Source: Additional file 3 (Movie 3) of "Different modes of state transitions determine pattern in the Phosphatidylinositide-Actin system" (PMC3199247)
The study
The authors depolymerize actin in Dictyostelium discoideum cells with latrunculin A, rinse the drug away, and film how actin and membrane phosphoinositide patterns reorganize at the cell surface attached to the glass. During recovery, actin waves can travel along this surface.

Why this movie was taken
It continues the recording of Movie 2, to follow a lipid label together with actin. The cell (AX2-214 parent strain) expresses PH-PLCδ1-GFP, a label for PI(4,5)P2 (PIP2), and mRFP-LimEΔ, a label for filamentous actin. Imaging is by TIRF, which highlights structures close to the attached surface; both channels are recorded simultaneously. Left: mRFP (actin), in grey. Middle: GFP (PIP2 label), in grey. Right: fluorescence intensity along a line scan, GFP in green and mRFP in red; the horizontal axis runs from 0 to 18 µm. The scan position is outlined on both images in the first frame. Interval 1 s per frame, 74 frames; no clock is printed.

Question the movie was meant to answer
How, if at all, do the intensity and distribution of the PIP2 label change over time in relation to the actin label?

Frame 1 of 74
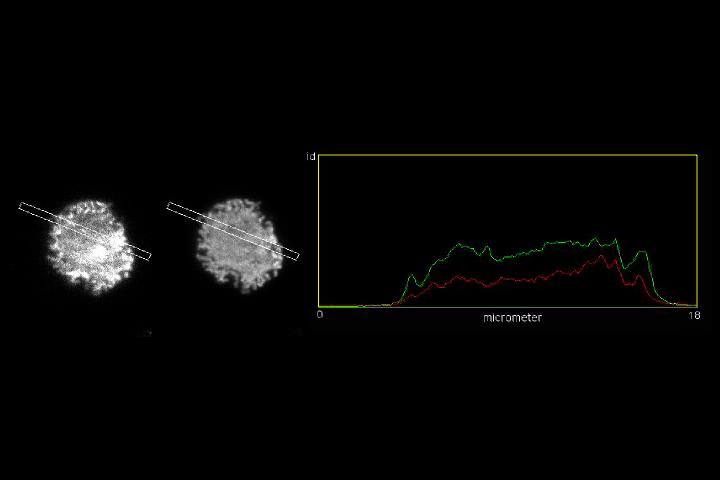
This is the substrate-attached membrane of a single Dictyostelium cell rebuilding its actin cortex after latrunculin A, which sequesters actin monomers, was washed out. LimEΔ binds filamentous actin, and the PH domain of PLCδ1 binds the headgroup of PI(4,5)P2, so the two labels report cortical polymer and one membrane lipid at the same time. From other work, PIP2 recruits and regulates many actin-binding proteins and is the substrate from which PI3-kinase makes PIP3, while PTEN converts PIP3 back. In recovering cells, actin waves separate PIP3-rich membrane, the inner territory, from PIP3-poor external membrane (PMC2851664). The movie asks whether PIP2 changes along with such a wave.

At this moment actin is unevenly distributed: filaments are dense in a patch inside the attached area, along one flank, and in clumps near the ruffled margin, with sparser cortex elsewhere. The PIP2 label covers the attached membrane fairly evenly, as a broad plateau along the scan. Even does not mean high. In the preceding recording of the same cell, an expanding actin wave crossed PIP2-rich external membrane and left it about 40% lower in PIP2 label and richer in actin, and that recording ends in the state seen here. So nearly all the attached membrane is probably already inner territory, low in PIP2 and perhaps rich in PIP3. The actin patch may be an early wave, but one frame cannot show propagation. Dips shared by both labels near the margin probably reflect gaps in membrane contact, since TIRF dims membrane that lifts off the glass.

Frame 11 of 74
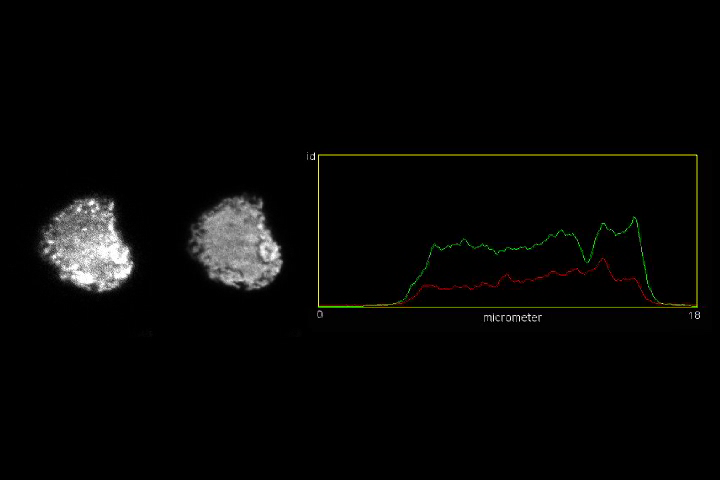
Over these ten seconds the cell remodels mainly one flank, and the first local rise in PIP2 appears there. The actin-dense region shifts from inside the attached area toward that flank and merges with a compact clump of filaments at the edge. Just above it the margin pulls in and smooths, while the opposite side spreads slightly, so the cortex can already reshape the cell.

At the actin clump the PIP2 label first brightens into a spot, reaching roughly 1.4 times the plateau after some seven seconds, then opens into a small ring. The scan now shows a narrow PIP2 trough near 13 µm, on the inner side of the actin peak, present for about three seconds. Actin does not dip there, so membrane lift-off alone explains this trough poorly, unlike the shared dips at the start. It could be local PIP2 loss, but a folded or cup-like membrane could also give a ring. The spot may be the first foothold of PIP2-rich membrane at the cell edge, though folding could brighten it too. Elsewhere the low PIP2 plateau is nearly unchanged, so the probable inner territory still holds, and a propagating wave is not yet established.

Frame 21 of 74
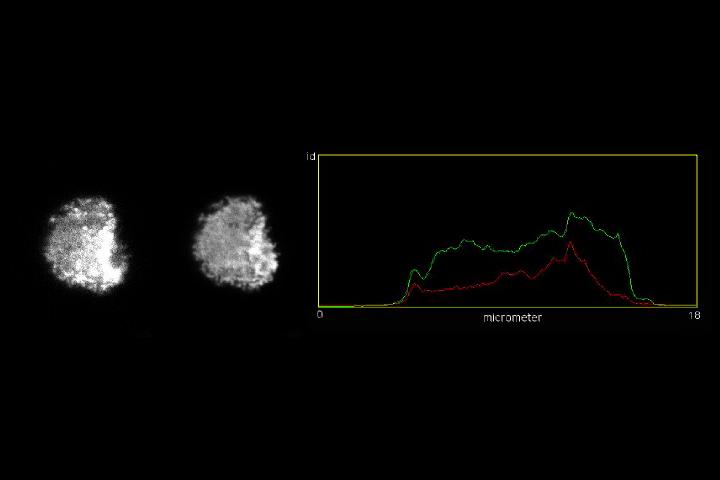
The filament clump at the flank grows into an elongated actin band that moves inward, so a travelling actin structure now looks likely. Along the scan, its peak rises within about two seconds and shifts from about 13.5 to 12 µm, mostly in two steps, then stalls for the last few seconds. Actin stays sparse between band and margin, although the PIP2 label shows membrane still near the glass there. A separate clump near the lower margin breaks up, probably by disassembly.

PIP2 is not depleted at this band but gains there. The small ring stretches and then fills in, and the PIP2 label rises to about 1.5 times its plateau at the band and on its outer side, along the same stretch of flank. A PIP2-rich domain is thus opening at the cell edge. PTEN could be entering from the free membrane: in another recovering cell of the same study, PTEN appears at one edge as a crescent where actin is sparse. Local PIP2 synthesis is an alternative, and folded or closer membrane would also brighten the label. The trough noted earlier was short-lived; only shallow dips recur just inside the band before vanishing.

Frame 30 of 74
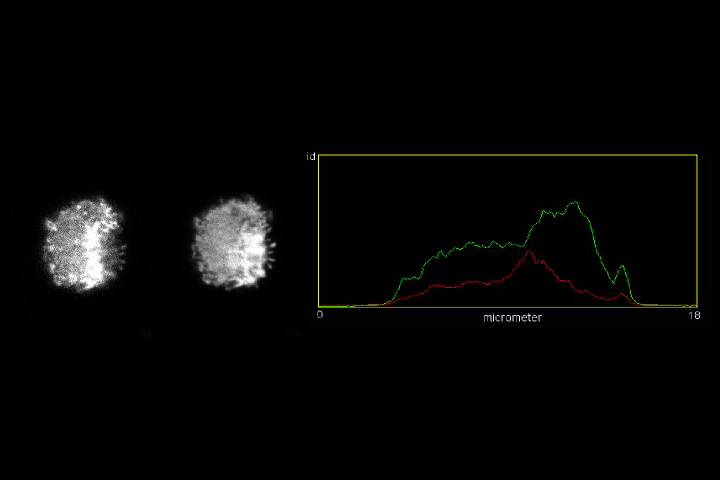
The actin band now behaves as a wave. A new actin peak rises about 1.2 µm further inward within two seconds while the old one fades, then creeps from about 10.7 to 10 µm. This fits polymerization at the inner front and disassembly behind, rather than filaments sliding as a block; in other recovering cells, waves treadmill in this way at about 0.1 µm/s (PMC2851664).

PIP2 is clearly higher behind the wave than ahead of it. Its label climbs to roughly 1.7 times the inner plateau, peaking near 12 µm where actin has fallen, with its inner edge close to the actin front. More local PIP2, perhaps through PTEN, explains this better than closer membrane alone, since actin falls there. The inner plateau has not dropped; it keeps the low level it had at the start. So PIP2 is being raised behind the wave, not removed ahead of it, as expected if external-type membrane invades a PIP2-poor, possibly PIP3-rich territory. No PIP3 label tests the last point.

At the outer margin, thin fingers carrying both labels remain while PIP2 signal drops just inside them, probably because membrane retracts or lifts off between them.

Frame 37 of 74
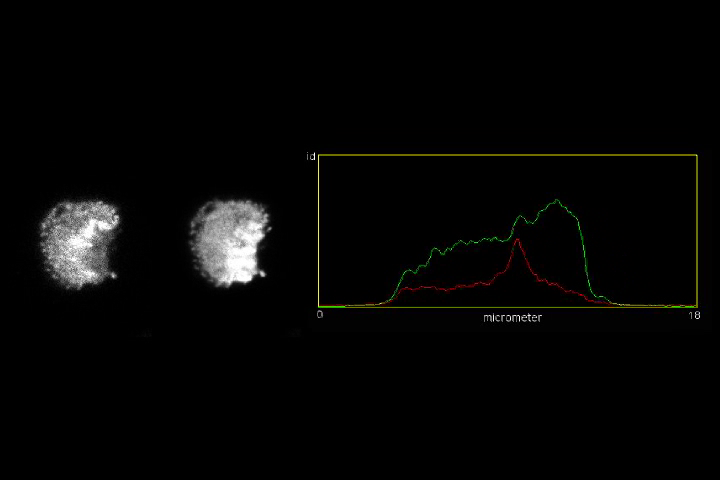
The actin wave now sharpens into a boundary between two membrane states. Along the scan its peak grows taller and narrower but creeps inward only about 0.5 µm, to roughly 9.5 µm. Filaments thin out behind it and the lower end of the band disperses, leaving an arc that reaches the margin at its upper end.

The PIP2 label steps up across this actin peak, and the high region behind persists at about 1.6 times the inner plateau. Its level barely changes, but its inner border advances with the actin. Meanwhile actin is denser ahead of the wave than behind it, resembling the PIP3-rich territories described in other work, so the wave is probably the retreating border of such a territory.

The margin on the PIP2-rich side pulls in and becomes concave and smooth, losing nearly all its fingers. This could be rear-like contraction by myosin II, which is unlabelled here; crowding of retracting membrane may add some PIP2 signal.

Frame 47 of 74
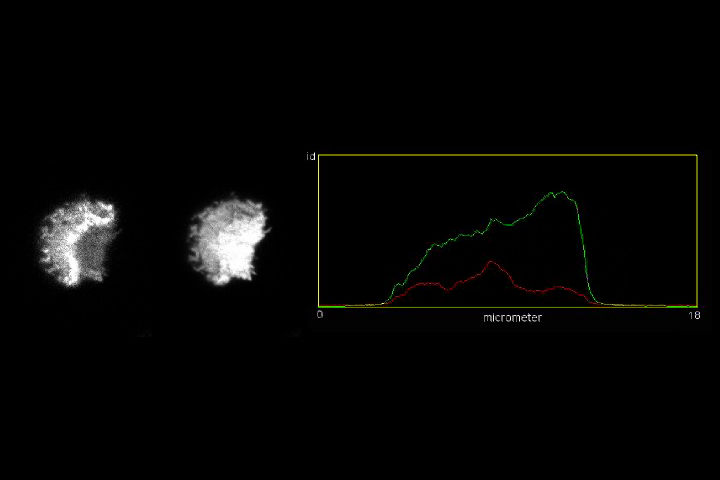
The actin wave joins into a continuous barrier and travels steadily into the inner, probably PIP3-rich, territory. Separate filament clumps link within about five seconds, and the lower end, which had dispersed, rebuilds down to the margin. Along the scan the peak moves from about 9.4 to 8.2 µm at a nearly constant 0.12 µm/s, unlike its earlier steps. It also drops by about a third, although the band strengthens lower down. Behind it, filaments thin to a sparse, even cortex, which fits continued disassembly.

The PIP2-rich region expands with the wave. A small PIP2 shoulder tracks the actin peak, but the border is now more a slope than a step, with the label highest some 3 µm behind. Newly crossed membrane may therefore still be gaining PIP2, through PTEN or local synthesis.

The inner territory narrows, and its outer margin turns ragged with actin-rich ruffles and gaps, while the PIP2-rich side remains comparatively smooth.

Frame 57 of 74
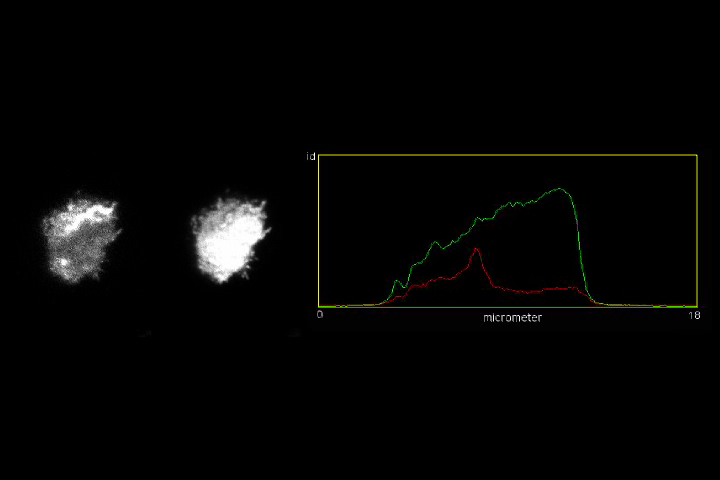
The actin wave breaks in two, and the probably PIP3-rich territory collapses faster in its lower half than in its upper half. Within about five seconds the band thins at its middle. Its lower segment shrinks to a fading clump without forming a new front, while the upper segment stays dense and consolidates into an oblique front facing the remaining territory. The continuous barrier was therefore transient. On the scan the actin peak sharpens and grows by about 30%, but slows to roughly 0.07 µm/s, from 8.2 to 7.5 µm.

PIP2-rich membrane with sparse cortex now extends through the break to the opposite lower margin, where ruffles withdraw and the edge smooths. This suggests that lipid conversion can proceed without a persistent strong actin band. Behind the scanned wave, the PIP2 label rises about 20–25% near 9 µm and about 10% near 10 µm while its maximum barely changes. The more recently crossed membrane gains more, which supports delayed PIP2 gain. Closer membrane contact could contribute, but PIP2 still grades smoothly across the front rather than stepping.

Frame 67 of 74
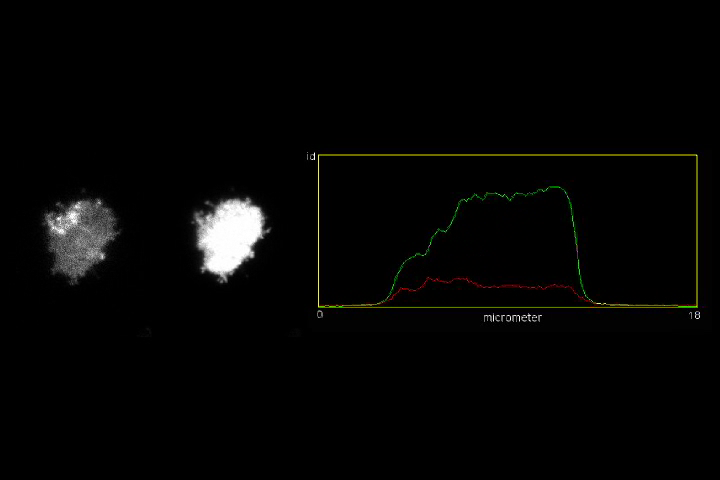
The wave reaches its endgame: the probably PIP3-rich territory shrinks to a small remnant at one corner as PIP2-rich membrane takes over nearly all of the attached surface. Actin first curls around this territory, almost enclosing it within three seconds. The front then disassembles from its far upper end inward, leaving a patchy actin cluster with dark gaps, while the isolated lower clump fades.

On the scan, the actin peak loses about half its height and broadens, creeping only from about 7.5 to 7 µm, so here the wave dies down more than it travels. PIP2 catches up behind it: the slope fills into a flat plateau from about 7 to 12 µm, mostly within the last six seconds or so, with a roughly 40% gain near 7 µm but an unchanged maximum. This strengthens delayed PIP2 restoration, through PTEN or synthesis, toward a common level. The remnant stays PIP2-poor, although gaps dark in both labels there probably include lifted membrane. A small actin spot on the opposite flank stays local and starts no new wave.

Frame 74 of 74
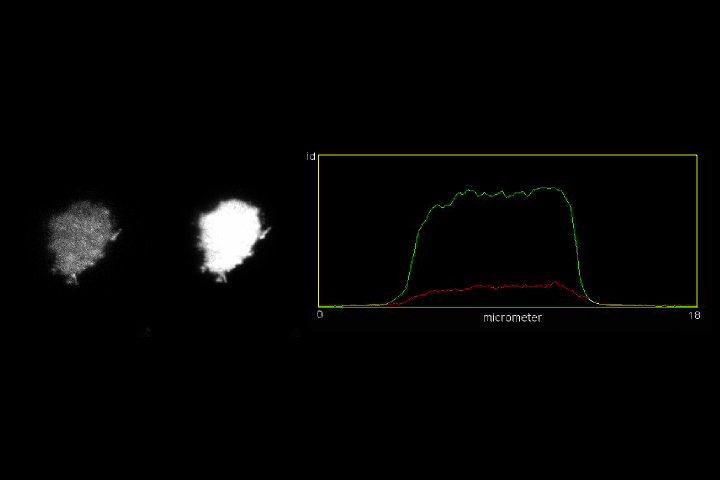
The last probably PIP3-rich territory disappears, leaving the attached membrane in one PIP2-rich state with a sparse, nearly uniform actin cortex. The remaining actin cluster fades in place within about four seconds, without a new front, so net filament disassembly ends the wave rather than further travel.

PIP2 rises as this actin falls: near 5 µm on the scan its label gains roughly 50–60%, mostly in those same seconds, and levels toward the existing plateau, whose maximum stays unchanged. Opposite changes in the two labels argue against closer membrane contact alone and favour PIP2 restoration, through PTEN or synthesis. The ragged margin there also withdraws by about half a micrometre and smooths, so some PIP2-poor membrane was probably lifted off or retracted rather than converted.

Filaments persist in small protrusions at the opposite flank and lower tip, but these stay local. Over the movie, PIP2 thus follows the territory the wave borders more than actin density itself.

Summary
After latrunculin A washout, this Dictyostelium cell moves from a PIP2-low, actin-richer attached membrane to a PIP2-rich one with sparse cortex, with an actin wave at the moving border. At 0 s PIP2 is even but low: the preceding recording of this cell shows an expanding wave lowering PIP2 label by about 40% to this level. By 10 s a PIP2 spot, then ring, appears at an actin clump on one flank. Between 10 and 29 s actin moves inward in steps, with PIP2 rising at and behind it. By 36 s a sharp actin peak separates the two membrane states. From 36 to 46 s it advances at about 0.12 µm/s, near the 0.1 µm/s known for treadmilling waves (PMC2851664). By 56 s the band has broken, and its lower part fades while PIP2-rich membrane reaches the opposite margin. By 66 s actin curls around a shrinking remnant, which disappears by 73 s. The PIP2-low territory is probably PIP3-rich, as in other work, with PTEN or lipid synthesis raising PIP2; neither PIP3 nor enzymes were labelled here.

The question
PIP2 label changes strongly, in intensity and distribution. It is evenly low at first (frame 1), then becomes higher behind the actin wave than ahead of it (frames 21–37), about 1.6–1.7-fold at 29–36 s. The membrane ahead keeps its starting level, so PIP2 is raised behind the wave rather than lost in front. The high region expands as the wave advances, although its border becomes a slope (frames 47–57). At the end PIP2 is uniformly high, nearly twice its starting plateau, while actin is low and even (frame 74). Once the wave is established, PIP2 therefore follows the side of the wave, not actin density. With the fall seen in the preceding recording, the change is reversible in this cell. The movie answers clearly for this cell and label, but only partly for mechanism: membrane contact, folding and probe availability also affect TIRF signal.

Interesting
1. PIP2 keeps rising after the actin front passes: 9–10 µm along the scan, it needs some 10–20 s after the actin peak to reach about 80% of its final level. Lipid restoration may be slower than actin turnover. I am fairly confident of the lag, less of its cause. Test: image PTEN, PIP3 and PIP2 labels together with a uniform membrane marker, and in PTEN-null cells.

2. The PIP2-rich state first appears at a flank site where a PIP2 spot became a ring around 10 s, then spreads inward. In another recovering cell of the same study, PTEN likewise appears at one edge where actin is sparse, so lateral entry of PTEN could start the conversion; a cup-like fold could also make the ring. Confidence is low for the ring, moderate for entry from the edge. Test: film many initiations with PTEN and membrane markers and 3D imaging.

3. The margin at the flank where PIP2 first rises retracts about 3 µm along the scan by 36 s, smooths, then nearly stands still, while other margins withdraw as the rest of the membrane converts; the attached area falls by about a third overall. The PIP2-rich state may favour rear-like contraction or detachment, since myosin II is known to prevail in external cortex (PMC2851664); retraction might also concentrate membrane. Confidence is moderate for the association, low for cause. Test: add myosin II and membrane labels, use interference reflection microscopy, and compare myosin II-null cells.

